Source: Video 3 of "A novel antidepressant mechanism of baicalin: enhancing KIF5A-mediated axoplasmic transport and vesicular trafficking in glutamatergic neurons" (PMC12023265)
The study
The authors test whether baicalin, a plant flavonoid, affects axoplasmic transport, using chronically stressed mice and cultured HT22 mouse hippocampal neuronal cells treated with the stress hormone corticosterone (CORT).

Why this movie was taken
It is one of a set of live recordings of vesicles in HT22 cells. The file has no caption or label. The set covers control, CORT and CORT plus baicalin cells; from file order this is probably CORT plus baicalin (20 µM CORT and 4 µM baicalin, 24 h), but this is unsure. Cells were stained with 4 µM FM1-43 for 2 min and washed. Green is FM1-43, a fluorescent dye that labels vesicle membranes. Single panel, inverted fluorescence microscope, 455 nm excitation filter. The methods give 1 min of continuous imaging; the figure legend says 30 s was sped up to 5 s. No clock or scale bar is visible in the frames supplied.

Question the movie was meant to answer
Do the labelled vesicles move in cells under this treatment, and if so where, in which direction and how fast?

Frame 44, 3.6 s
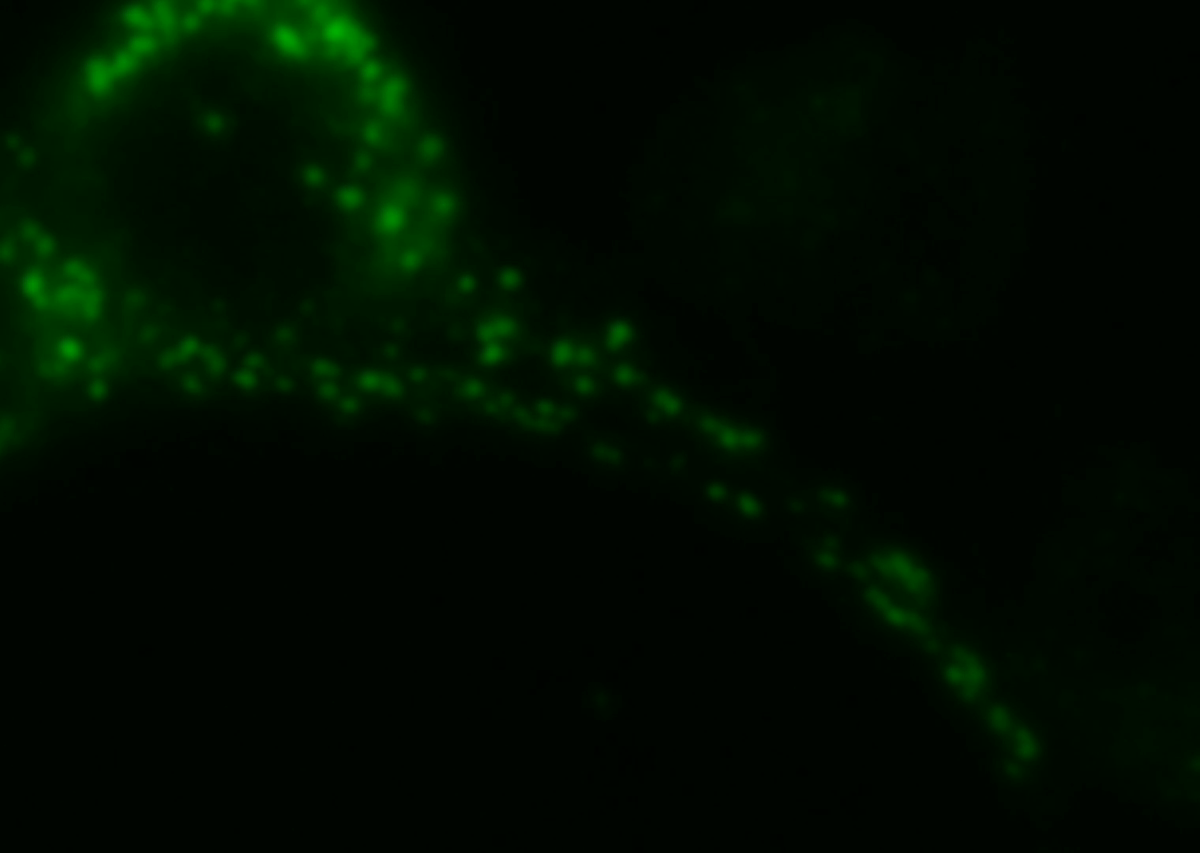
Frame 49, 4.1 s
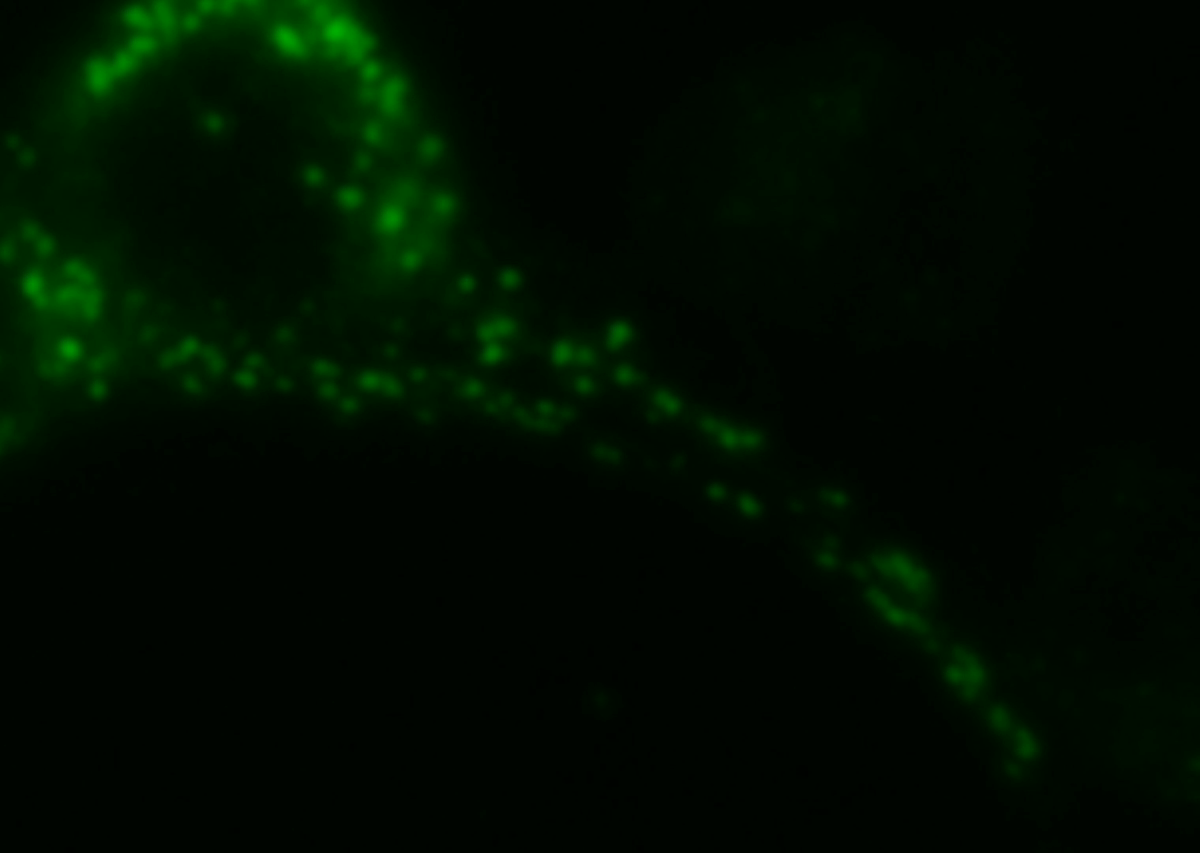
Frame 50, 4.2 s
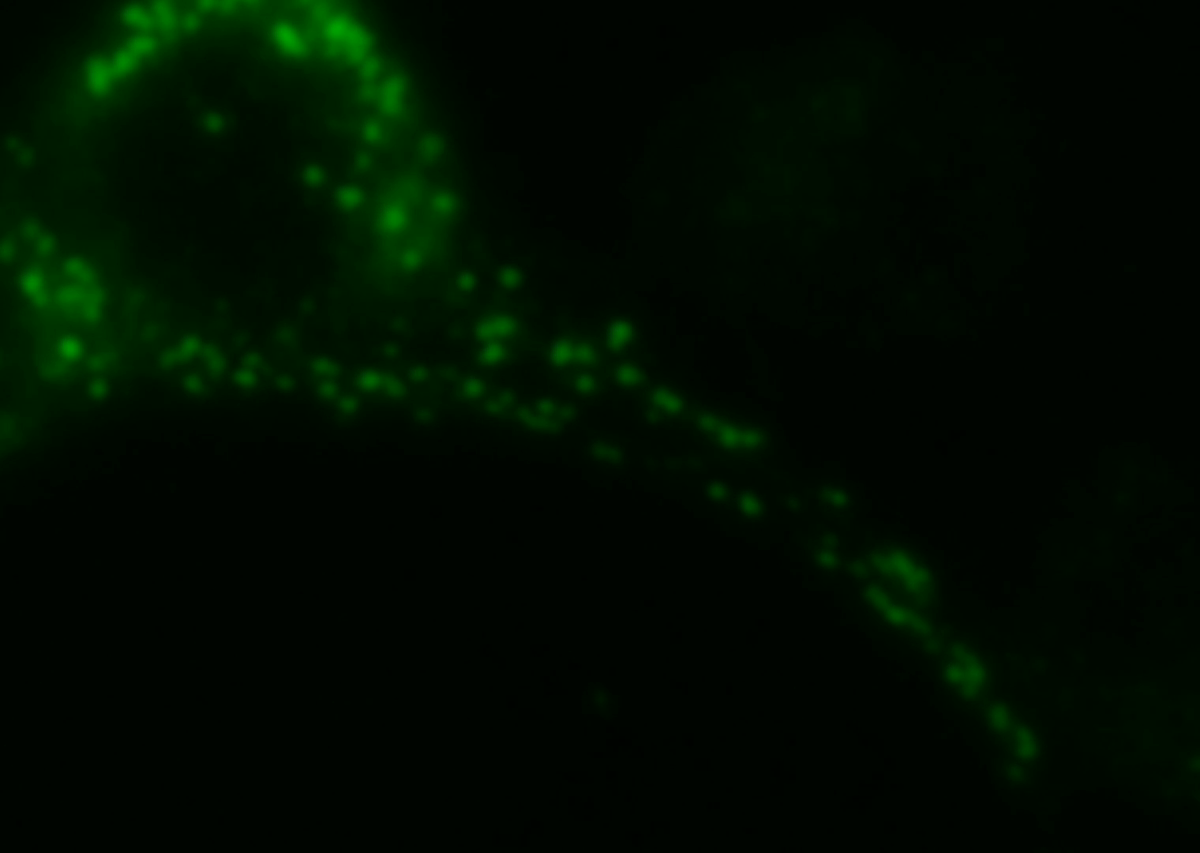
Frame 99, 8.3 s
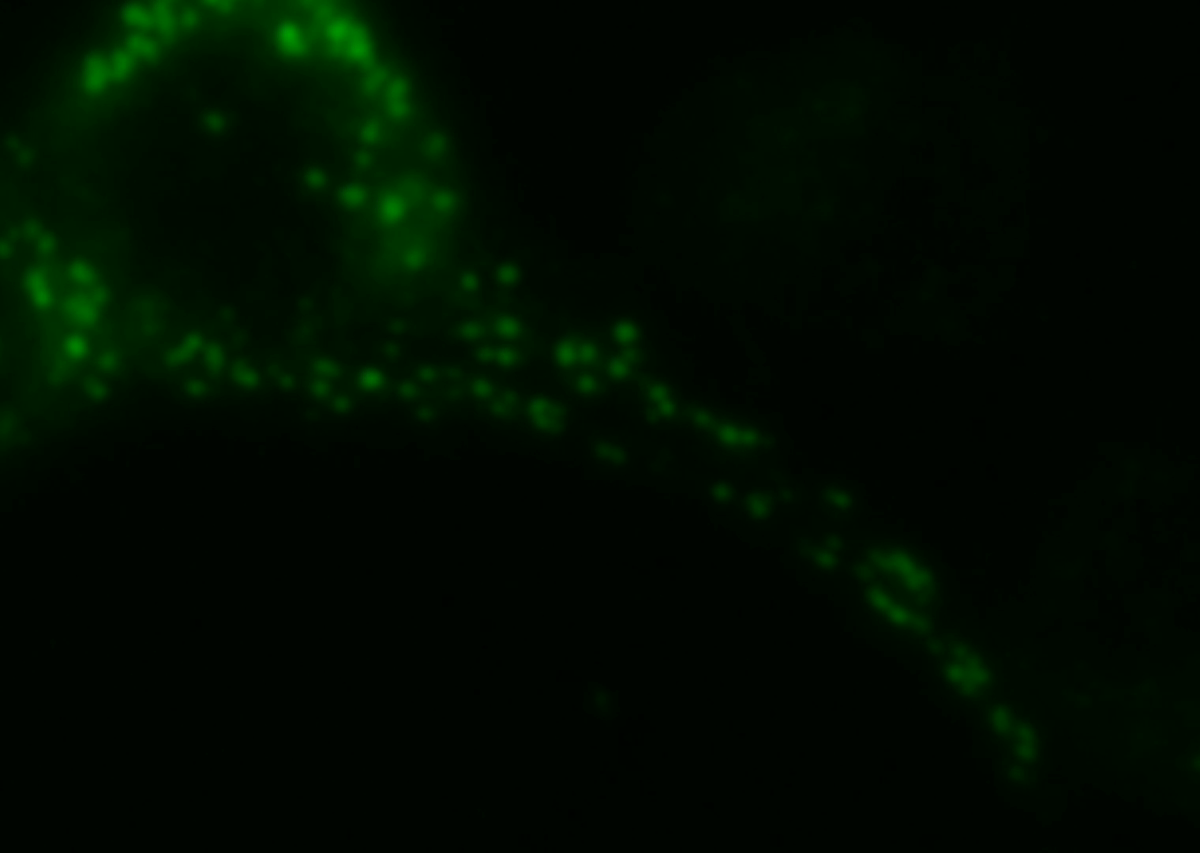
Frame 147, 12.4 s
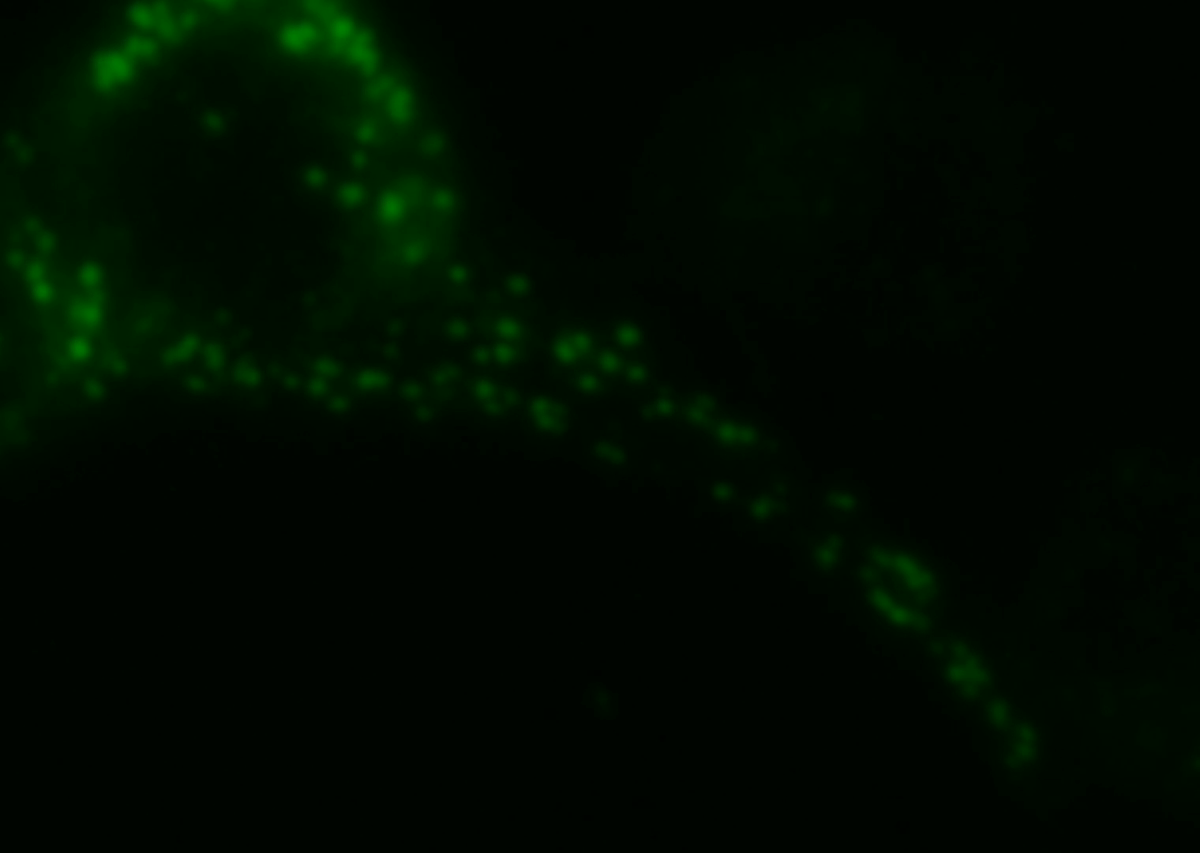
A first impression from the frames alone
Runs of dim cargo begin and end at stationary bright organelles, as if these were stations. Seen: the longest outward run leaves a bright punctum and stops beside a bright pair about eight organelle widths away. In the middle of the process a dim carrier reaches the outer member of a stationary pair, and soon afterwards a dim spot leaves its far side. Inference: bright, near-immobile endolysosomes could act as docking or exchange points, with small carriers budding from one and reaching the next. Passing by one carrier, or chance stops in a crowded narrow process, would look similar. Known from other cells: endosomes and lysosomes exchange content by brief contact as well as full fusion. The background treats vesicles only as moving or not moving, so it does not cover this.

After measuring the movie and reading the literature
Vesicles stop beside neighbours; docking stations not shown
In one nerve-like cell, the 16 ends of eight tracked vesicle runs lay no nearer to bright neighbours than chance, and in the one apparent relay the vesicle that left began to move before the other arrived, so the movie does not show bright vesicles acting as docking stations.

The first reader proposed that bright, near-still organelles in a neurite are stations from which small carriers bud and at which they dock. What can be said first is what could not be tested: exchange needs two-colour labels, and the other two movies gave only five and one clean runs. What remains is eight checked runs in one cell.

The movie holds 59 distinct images with little drift but heavy bleaching. In the upper row a dim spot slides off the side of a bright punctum, covers 117 px and halts beside a bright pair, where it stays a separate spot. The row is not still: a brighter spot moves 37 px toward the cell body and meets it head-on. During the meeting the bright spot's ratio rises to 0.81 and returns to about 0.66, the dim one dips to 0.30 and recovers, and a faint third spot appears. Three overlapping spots would do this; so might a brief exchange or a split. An uninvolved neighbour varies by as much, so the measurement decides nothing.

In the lower pair the order is clear and differs from the first report. The arriving carrier is 34-43 px away when a spot begins to emerge on the outer organelle's far side, and touches only an image later. In this one event departure is neither the same carrier passing through nor a result of contact. Whether the departing spot was an overlapping neighbour or a pinched-off piece is open: the organelle was elongated long before, but the fitted departing part was dimmer once free, and aperture flux is inconclusive.

Do runs begin and end at bright organelles more than expected? The 16 ends lie a median 23 px away, against 21 px by chance (P = 0.75), and looser or stricter meanings of 'bright' do not change this (P = 0.99, 0.93). Planted endpoints show the test would usually notice if half the ends were docked, but not a rare few. Some figures lean the other way: 3 of 8 runs have both ends close, 1.5 expected; the three striking runs alone give P = 0.11; a loose pass on Video2 gave P = 0.03 from three runs.

The source paper marks the long run and the lower pair in Figure 6D as moving vesicles and plots velocity, without discussing stops. Cargo halting beside stationary cargo and meeting oncoming cargo is known, and kiss-and-run was shown with two colours elsewhere. Ordinary crowded traffic is the best reading for this cell.

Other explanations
1. Obstruction: bright organelles physically stop carriers, without exchange. About 17%. For: D and E each end beside bright pairs; 3 of 8 runs have both ends near; known in axons. Against: no excess over all 16 ends.
2. Docking or exchange stations. About 8%. For: D and E come off positions touching bright organelles; flux and ratio excursions listed above. Against: endpoints at chance, departure before arrival in 1 of 1. A rare or selective docking (fewer than half of ends) is not excluded, nor transfer below about 15-30% of a carrier or of contents without membrane dye.
3. One carrier passing straight through the lower pair. About 1%: arriving and departing spots are both in view at f85 and f91.
4. Artefact (compression, repeats, drift). About 2%: runs span several distinct images, drift is small.
Separate question, origin of E: an overlapping neighbour leaving, or a piece pinched off O. Open. For a neighbour: O was elongated long before. For pinching off: E's fitted amplitude falls from 0.9-1.1 to 0.23-0.42 of the inner member while O's rises from 0.7-0.8 to 1.1, though the two-spot fit is degenerate. Likewise X may be a passing third spot or a fragment of D.

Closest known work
Nearest opened: PMC6823667, review. Stationary cargo in neuronal processes impedes passing cargo of any type and builds up stalled cargo. Same: carriers stopping beside stationary organelles in a narrow process. Differs: not FM1-43 in HT22. Left as new: only this cell type and dye.
PMC10645962 (opened): cargos pause beside large structures, jam and meet oncoming cargo; same crossing behaviour, other cells, label-free.
PMC9359993 (opened): kiss-and-run of Rab5 and Rab11 vesicles on SNX1 sorting endosomes with cargo flow; the stations idea with two-colour evidence, which is absent here.
PMC4695265, Che et al. 2016, 'Cargos slow down when crossing stationary organelles' (could not be opened; title): closest by title.
PMC8186482, PMC5026700 (abstracts only): kissing and fusion of late endosomes and lysosomes. PMC7360120 (abstract only): ELKS1 captures Rab6 cargo at terminals.

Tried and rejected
A check endpoint test: its null included positions on top of bright organelles, and it lost spot E; replaced by checked runs and resolvable positions. The checked runs were picked by tracker plus eye, so selection remains. Conservation of flux in the lower pair: multi-spot fits are degenerate and aperture scatter too large, so exchange is called untested rather than excluded. My earlier statement that D and R keep their brightness was too strong, since D dips and R rises during contact; so was treating E as a pre-existing neighbour. Slowing of D near bright organelles: steps 6-16 px/image with no clear relation, too few points. Needed but impossible here: two-colour content transfer, and more cells per condition.

